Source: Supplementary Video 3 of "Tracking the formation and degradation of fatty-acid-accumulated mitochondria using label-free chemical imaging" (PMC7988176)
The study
The authors use label-free imaging of live MIAPaCa-2 human cancer cells to examine lipid and metabolism in single organelles, and ask how lowered temperature affects them.

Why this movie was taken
It follows lipid-bright structures in a magnified area of living cells kept at room temperature (24 °C) for about 1 h before imaging. No dye is used. The grey image is coherent anti-Stokes Raman scattering (CARS) tuned to lipid CH2 vibration: brighter means more signal, mainly lipid. Lipid droplets are also bright in this channel. Single panel, probably denoised. Frames are typically 2.2 s apart, so 97 frames would be about 3.5 min if none were skipped; no clock or scale bar is visible. If it is from Video S3, the temperature could differ.

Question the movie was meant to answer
How do the shape and position of the lipid-bright structures behave over time?

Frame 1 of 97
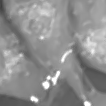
Several MIAPaCa-2 pancreatic cancer cells lie side by side, separated by lipid-poor gaps, and after about an hour at room temperature some already hold very dense lipid stores. CARS contrast comes mainly from CH2 bonds in acyl chains. The granular, moderately bright zones in three of the cells are therefore probably crowded membranes such as ER, Golgi and ordinary mitochondria, while the smoother areas hold less concentrated lipid.

The strongest signal comes from a few compact bodies in the thinner cell margins and near the cell contacts: a slender curved rod, a rod with a swollen base, and rounder bodies close by. Neutral-lipid droplets are normally pulled round by surface tension, so the curved rod fits better with lipid held inside an elongated organelle, probably a fatty-acid-loaded mitochondrion. The round bodies could be droplets or rounded mitochondria; without a mitochondrial marker, shape alone cannot decide.

Mitochondria normally import fatty acids and burn them by β-oxidation. Cooling may slow consumption more than supply, letting acyl chains accumulate, although this frame cannot test that. The movie will show whether these bodies bend, fuse, divide or travel, as mitochondria on a cytoskeleton can, or stay fixed in the cooled cells.

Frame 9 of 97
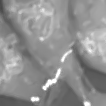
The lipid-rich bodies near the cell contact are mobile, and within roughly 18 s three of them become one continuous-looking chain. The small round body first meets its larger neighbour, then this pair joins the base of the swollen rod by about 7 s. Over the next 11 s the compact clump draws out into a beaded strand, while the curved rod barely moves.

Merged oil droplets would relax toward a sphere, so lengthening suggests a flexible organelle unfolding, or a row of tethered bodies being pulled straight, probably along the cytoskeleton. This makes my reading of the large round body as a single droplet less likely; it may have been a folded or tilted tubule. Contact closer than the optical resolution would look the same as membrane fusion, so fusion remains unproven.

Nearer the cell centres, weaker granules now resolve into curved threads, perhaps ordinary mitochondria rearranging or shifting into focus. Room temperature has not stopped organelle movement.

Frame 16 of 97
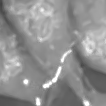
The lipid-rich chain sheds its end bead, which travels inward toward the neighbouring organelle-dense zone. Within about 2 s the terminal body goes from touching the chain to lying clear of it. It covers some three to four of its own diameters over roughly 10 s, then slows and nearly stops. Such a directed run suggests motor transport, probably dynein on microtubules if the tracks converge there, rather than diffusion. A much dimmer granule moves the opposite way and meets or passes it, so traffic runs in both directions.

The bead leaves round and intact, which weakens my idea of one unfolding organelle: at least this end was either a separate, tethered body or a mitochondrial segment that split off. The remaining chain bunches up, shows a narrow neck, then straightens by the last frame, so its units are flexibly linked. The pair at the lower cell edge swings by about a right angle without separating, implying a firm attachment or a single organelle. The curved rod stays put, but the straight rod's near end creeps toward it, so the gap between them is now less than half what it was at the start.

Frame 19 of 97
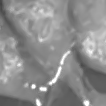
The lipid-rich chain divides again while the bead it released earlier reverses and heads back toward it. The chain's two-lobed end segment, already joined only by narrow necks, comes free within one frame interval (about 2 s) and drifts toward the returning bead, leaving one small round unit on the straight rod. This could be mitochondrial fission at a constriction or the parting of bodies that were only tethered; CARS cannot show whether a shared membrane was cut.

The bead makes most of its return in a single roughly 2 s step, then shifts more slowly. Such a reversal suits opposing motors such as kinesin and dynein, so my earlier emphasis on a dynein run was too one-sided. A dim granule reappears behind it, probably the one it met earlier, so that encounter was not a lasting fusion.

The curved rod, stationary until now, slides toward the straight rod until their ends nearly touch. Fusion between them is not shown.

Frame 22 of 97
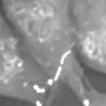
The lipid-rich bodies swap partners: the travelling bead rejoins the two-lobed segment just as the straight rod gives up its rounded end. The bead and segment close on each other, meet by about 4 s and form a compact clump, which opens about 2 s later into a bent, three-lobed chain. The lobes do not round up into one larger sphere, which argues against rapid coalescence of free oil droplets. It fits mitochondria touching or fusing, or droplets held together without merging, and CARS cannot tell these apart.

In that last step, the unit at the rod's end pulls clear as a round body. It looks larger than the small unit left there earlier while the rod looks shorter, so it probably took some of the rod's swollen base with it, as mitochondrial fission would, although a focus shift could also enlarge it. The two rods stay end to end with a visible gap, so their approach has not become fusion. The dim granule stays behind, apparently not bound to the bead.

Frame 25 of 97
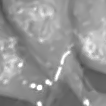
The lipid-rich bodies keep making brief contacts, and the two-lobed segment rounds up. The bead leaves the three-lobed chain within about 2 s, so their contact lasted only seconds: tethering, or perhaps the "kiss-and-run" fusion described for mitochondria elsewhere. The remaining pair then contracts from two lobes to an oval and, by about 7 s, to one round body somewhat wider than either lobe.

Two droplets coalescing would look like this, so my argument against droplet coalescence is now weaker. A short mitochondrion rounding up or tilting end-on would look similar, and the near-saturated signal prevents a comparison of lipid content. A later return to two lobes would argue against coalescence.

The body shed by the straight rod opens into a large and a small lobe. Its earlier round outline was therefore probably two units seen overlapped, perhaps including the small one left there before, which makes fission from the rod's base less certain. Both rods hold position, still separated.

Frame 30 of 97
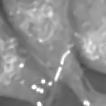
The round body formed from the two-lobed segment opens out again, so the rounding was probably reversible folding, tilting or overlap and not coalescence. The bead rejoins it by about 4 s. The joined bodies then lengthen over the next 4 s or so, and by 11 s the bead lies beside a distinct two-lobed unit across a narrow, dimmer neck. Coalesced oil droplets would not readily redivide, so this meets the test I set earlier and favours paired units or a flexible mitochondrion. The contact could have reshuffled lobes, however, and it does not prove membrane fusion.

The body shed by the straight rod also resolves into two: a waist deepens from about 4 s, and by 11 s a clear gap separates the larger lobe, which has moved off, from the smaller one, which stays near the rod. This supports two touching units, further weakening the case for fission from the rod's base. Signal falls across the whole field meanwhile, probably through focus, so part of the sharper necks may be optical, but the larger lobe's displacement is real. Both rods hold still, perhaps anchored, so the mobility is selective and cooling alone does not explain their stillness.

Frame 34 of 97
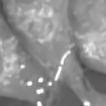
The bead leaves the two-lobed unit again, opening a clear gap by about 4 s. It shifts roughly one diameter toward the organelle-dense zone and has nearly paused by 9 s. It separates round and intact for a third time, so the two are probably only transiently tethered; very brief membrane fusion remains possible. The two lobes, by contrast, stay joined while their axis swings by about 40–50°, as expected of one constricted mitochondrion or a tightly bound pair. So these bodies seem to have two grades of attachment, one weak and one durable.

The bead dims partway and regains its brightness within about 2 s, far too fast for lipid to be burned and restored, so it probably bobbed through the focal plane. The lipid-rich spot bordering the organelle-dense zone also dims and stays weaker; defocus is likelier than lipid loss.

The larger body shed near the straight rod drifts slightly farther off, while the small one and both rods hold still.

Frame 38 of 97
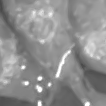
The straight rod slides end-on to the curved rod, and the two become one continuous-looking lipid-rich filament. Their gap narrows by about 4 s and is bridged, with a slight waist, by 7 s; by 9 s the waist has nearly gone. The straight rod's far end advances and leaves the small round body behind, while the curved rod stays nearly still. My suggestion that both rods were anchored was therefore wrong for the straight one. Alignment followed by joining is what end-to-end mitochondrial fusion would look like. However, the combined filament is slightly shorter than before and has a small bulge at the joint, so the ends may only overlap.

The two-lobed unit rounds up by 7 s, then reopens within about 2 s along a new axis with unequal lobes, again suggesting tumbling rather than coalescence.

The travelling bead moves inward and touches a dim granule, which remains a faint tail, so their lipid has not visibly mixed.

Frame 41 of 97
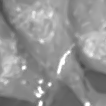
The travelling bead reverses a second time, leaving the dim granule and rejoining the two-lobed unit. It lets go by about 2 s and meets the unit by about 4 s, then shifts along to its lower end by 7 s. The granule stays where it was, so that contact was transient too. This quick return again suggests opposing motors, or an elastic tether; diffusion is less likely. The unit closes to an oval, then lengthens and reopens as two lobes, so it has not coalesced. The larger shed body moves toward this cluster in the last step.

The straight rod keeps sliding along the curved one: its free end advances, the shared filament shortens, and the bulge at the joint widens into a side shoulder, while the curved rod's far end holds still. End-to-end fusion would not require this shortening, so my fusion-like reading at frame 38 now looks less likely than side-by-side overlap, although contraction or tilting after fusion remains possible.

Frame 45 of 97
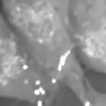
The two lipid-rich rods are probably lying side by side, not fused end to end. The straight rod's free end advances for about another 4 s and then stops, while the overlap becomes a broad step: one rod's blunt end shows on one side and the other's on the opposite side. This is further evidence against the fusion I suggested at frame 38. The sliding would suit motor-driven movement along a shared track, though CARS shows neither motor nor track.

The small body left behind makes a jump toward the straight rod's free end in the last 2 s or so, with a faint strand spanning the remaining gap. It may be tethered by a thin, lipid-poor tubule, or may simply be using the same path.

The bead stays with the two-lobed unit for the whole interval of about 9 s. Together they swing into a three-lobed arch, which looks almost continuous by 7 s and then bends sharply with the lobes distinct again. Such hinge-like flexing without rounding again favours linked bodies over coalescing oil.

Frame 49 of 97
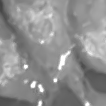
The travelling bead leaves the two-lobed unit once more and pairs with a new partner. The three-lobed arch breaks apart: a narrow gap appears by about 2 s and widens clearly by 7 s. The lobe that departs is the largest and lies where the bead docked earlier, so it is probably the bead, while the two lobes left behind stay joined, straighten into a short rod and match the original unit in size. The freed lobe then moves inward to the far side of the round body that had been hovering nearby, probably the larger body shed by the straight rod, and by 9 s the two form one pear-shaped outline. Its uneven ends, the broader one probably the bead, suggest contact or overlap; neither mitochondrial fusion nor droplet coalescence is shown.

If these identities are right, the bead has now parted from the others for a fourth time while the two lobes have never been seen to separate, which supports my idea of one weak and one durable grade of attachment. Contacts during the arch leave some room for a swap of lobes.

The small body edges nearer the rods along the persisting faint strand, which strengthens the case for a real tether or track. The rods keep their stepped overlap with little further sliding.

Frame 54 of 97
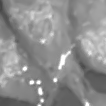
The newly paired lipid-rich bodies part again, so their pear-shaped outline was contact or overlap, not lasting fusion or droplet coalescence. The pair opens into two lobes within about 2 s, stays bridged at 4 s, and is two round bodies with a clear gap by 7 s. They then stay close without rejoining, perhaps because of a loose tether or shared track. A brief "kiss-and-run" mitochondrial fusion cannot be excluded.

The neighbouring two-lobed unit swings flat, holds for several seconds, then turns upright, its waist becoming indistinct but its lobes never separating. It thus remains the more durable attachment here. By contrast, the pair at the lower cell edge now resolves into two round bodies with at most a narrow, dim link, making my single-organelle option at frame 16 less likely.

The dim granule fades while drifting toward the organelle-dense zone, probably leaving focus. The rods and small body hold still, but their connecting strand becomes harder to see, so a permanent tether remains unproven.

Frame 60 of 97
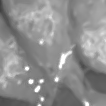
The lipid-rich bodies repeat their brief contacts: the smaller round body nearer the two-lobed unit, probably the one shed earlier by the straight rod, joins the unit and then leaves again. It lines up above the unit by about 4 s, merges into a smooth curved rod by 7 s, straightens with no clear waist by 9 s, then parts from the same end by 11 s. The gap widens by 13 s as the unit re-emerges, tilted but still elongated and about its former size.

Coalesced oil would not readily redivide like this. The smooth outline suits "kiss-and-run" mitochondrial fusion, but the rod is shorter than its parts laid end to end, so overlap of tethered bodies is equally plausible. The larger round body, probably the travelling bead, stays apart through this contact, and the visitor ends up farther from it, weakening the tether I suggested between them.

The rods keep their overlap, with a narrower neck near the lower tip, while the small body edges toward them. The organelle meshworks change texture in several cells together, probably from some focus drift as well as organelle movement.

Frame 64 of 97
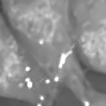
The two-lobed lipid-rich unit changes neighbours again, swinging away from the round body on the rod side and docking onto the one nearer the organelle-dense zone. It turns roughly flat within about 2 s, touches that body by 4 s, and by 7 s they form an irregular three-lobed clump. By 9 s the clump has become a smaller lobe on a larger oval. The top lobe looks smaller than the body that docked, so units may have overlapped or reshuffled; I can no longer say which belong together. The persistent neck argues against complete droplet coalescence, but fusion within the oval remains possible.

The round body left behind moves mainly in the last 4 s or so, toward the small body below the rods. A very faint arc trails it, perhaps a thin tubule or track, although denoising could create such a line.

The dim granule is visible again, which supports loss of focus, not lipid consumption, as the cause of its earlier fading. The rods keep their overlap.

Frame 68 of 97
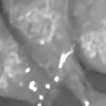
The lipid-rich clump behaves as a flexible, linked chain. The oval lengthens while its smaller lobe broadens, and by about 4 s the whole becomes a smooth, nearly straight rod. A distinct lower lobe reappears by 7 s, and by 9 s the chain has folded into a compact hook with about three lobes. The oval reported at frame 64 was therefore probably overlap or tilt, not completed coalescence, since surface tension would not readily pull one oil droplet into a rod and then a hook. One bending mitochondrion and several tethered bodies both fit; the brief smoothness does not prove a shared membrane.

The chain also shifts away from the dim granule. The nearby round body first edges back toward the chain, then reverses and moves about one and a half diameters toward the lower cell edge in 4 s or so. It never reaches the small body, so the approach I described was not a lasting course.

The two rods stay joined in outline, but their shared part looks slimmer and the upper tip reaches slightly farther, perhaps through slight sliding or tilt.

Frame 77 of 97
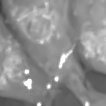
The three-lobed lipid-rich chain unfolds, straightens and bunches up again, supporting flexible linked units or one bendable mitochondrion rather than coalescing oil. The hook opens by about 7 s, is a smooth rod by 9 to 11 s and regains a waist by 15 s. Over the next 4 s it shifts inward toward the organelle-dense zone, about twice as fast as its preceding drift, and compacts into a clump with a new side shoulder, so motor pulling is plausible.

A body from another group enters the scene: the upper member of the former lower-edge pair leaves its partner behind, comes about one diameter toward the chain by 11 s and hovers beside it. By 18 s it has dimmed and moved roughly another diameter inward, and it is gone 2 s later as the clump forms. The clump's bright area grows by about a quarter in that step, close to the area of this one body, which favours docking as an extra unit. It may instead have left the focal plane, and fusion is not shown. The dim granule can no longer be seen separately either, so it may underlie the shoulder, which points toward its former place.

The round body that had been moving toward the lower cell edge now stays near the small body below the rods. The rods keep their overlap, while threads in the upper cell sharpen, perhaps through rearrangement or focus drift.

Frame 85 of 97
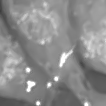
The lipid-rich clump opens into a branched body and keeps that form, now the steadiest arrangement this group has shown. Within about 2 s its shoulder spreads into two upper arms over a lower lobe. By roughly 9 s a narrow neck sets the lower lobe apart, and in the last 4 s the whole body swings, one arm shortening as the other lengthens, without any unit leaving. Fluid oil in one droplet would pull such arms in, so a branched mitochondrion or several firmly attached bodies fits better.

The round body that vanished at frame 77 has not reappeared, which favours docking as an arm over loss of focus. Membrane fusion remains unproven.

The body below the rods alternates between round and short-tailed while staying close to its small neighbour, probably a short rod tilting or an unresolved pair. The two rods remain overlapped. In the upper cell, weaker threads link into a longer arc, probably ordinary mitochondria rearranging or entering focus.

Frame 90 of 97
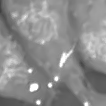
The branched lipid-rich body draws in its arms and becomes one compact, nearly smooth oval. It keeps its branches for about 4 s, while the notch between them starts to fill, then bunches into a lumpy mass by 7 s and rounds further by 11 s, shifting slightly toward the rod side. The steady form I described at frame 85 was therefore short-lived, and inward-drawn arms are what coalescing oil would produce, so that option regains some weight. Earlier compact forms reopened, however, making folding, tilting or tight packing of linked units still likelier; only reopening would tell, because the near-saturated signal hides internal boundaries.

The body below the rods stretches into a short, dimmer rod within about 2 s, then is round again by 7 s, as a short mitochondrion tipping end-on would; an unresolved pair remains possible. The overlapped rods hold still. Fine arcs sharpen in two cells while granules in a third soften, suggesting some focus drift alongside any mitochondrial rearrangement.

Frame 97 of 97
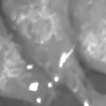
The lipid-rich clump reopens, so its rounding at frame 90 was probably folding or tight packing, not coalescence into one droplet. It lengthens within about 2 s, shows three lobes by 4 s and becomes angular by 7 s, then packs into a blockier mass without losing a unit. Several firmly attached bodies, or one contorted mitochondrion, would do this. Fusion between some hidden units remains possible.

The spot bordering the organelle-dense zone moves away from the clump by nearly its own diameter between about 4 and 7 s, then creeps inward and ends elongated, perhaps a short rod tipping into view or an unresolved pair. The two bodies below the rods hold still and the rods stay overlapped, while weaker threads in the upper cell change outline, through rearrangement, focus drift or both.

Across the movie, these stores repeatedly join, part and bend without lasting rounding, which favours flexible, tethered organelles over freely merging oil. Their mitochondrial identity and any membrane fusion remain unproven without a marker.

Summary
Lipid-dense bodies in the thin margins of these MIAPaCa-2 cells keep moving, touching and bending at room temperature. Mitochondria normally import and burn fatty acids. The authors' idea is that fatty acids accumulate in them on cooling, but this movie shows only stores already present. Assuming 2.2 s per frame, three bodies joined into a chain by about 18 s, then shed a bead that ran inward and reversed by about 40 s. Through about 145 s, bodies repeatedly paired, parted and swapped partners, while a two-lobed unit apparently kept its two lobes. Two rods met end to end at about 80 s, which looked like fusion, but by 97 s they had slid into a side-by-side overlap that lasted to the end. At about 167 s a chain, probably with a body arriving from the lower cell edge, gathered into a clump that branched (about 170–190 s), rounded (196 s), reopened, and ended as a blocky mass (211 s). Reversing runs suggest microtubule motors, and reopening suggests linked organelles, not merging oil.

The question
The movie answers this partly. Shape is clearly dynamic: rods, lobes, hooks and compact masses interconvert within seconds, and most compact forms reopen (frames 25–30, 64–68, 90–97). Position is clearly dynamic but selective: small bodies run, pause and reverse (frames 9–22, 34–41), one travels from the lower cell edge to the chain (frames 52–77), while the curved rod mostly holds its place and the straight rod slides along it (frames 34–45). Contacts are often brief (frames 49–54, 54–60). Identity remains unclear: elongated, bending forms favour lipid-loaded mitochondria, but round units that touch without merging are also what docked lipid droplets do, since droplets in several cell types rarely fuse spontaneously (PMC3009727). Neither fusion nor fission is proven. Focus shifts mimic some changes: signal fell across the whole field around frames 25–32. A seam between two cells also runs close to the early chain, so some neighbours may not share a cell. Without a warm control the movie cannot show a temperature effect.

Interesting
1. The rods slid past each other without lasting end-to-end joining (frames 34–45) and fork visibly at the end. Lipid-loaded mitochondria might be poor at fusing, or these may be different organelles. Confidence is high for the overlap and low for the cause. Photoactivated matrix GFP in one rod would show whether contents mix.

2. A faint strand continues beyond the curved rod's outer tip in frames 1, 25, 45, 64 and 97, and another links the small body to the straight rod from frame 45 on. They could be lipid-poor parts of the same mitochondria, meaning uneven loading, or neighbouring organelles. Confidence is moderate that they are real and low on their identity. CARS with inner-membrane, ER and neutral-lipid markers would test this.

3. The two-lobed unit apparently stayed linked from about frame 18 to 61, whereas the bead left other bodies four times (by frames 11, 23, 31 and 48), so attachments may differ in strength. Confidence is moderate, because position and size carry the identities through several contacts in which lobes could have swapped. Faster three-dimensional imaging, with nocodazole and with DRP1 or mitofusin loss, could separate transport, division and fusion.

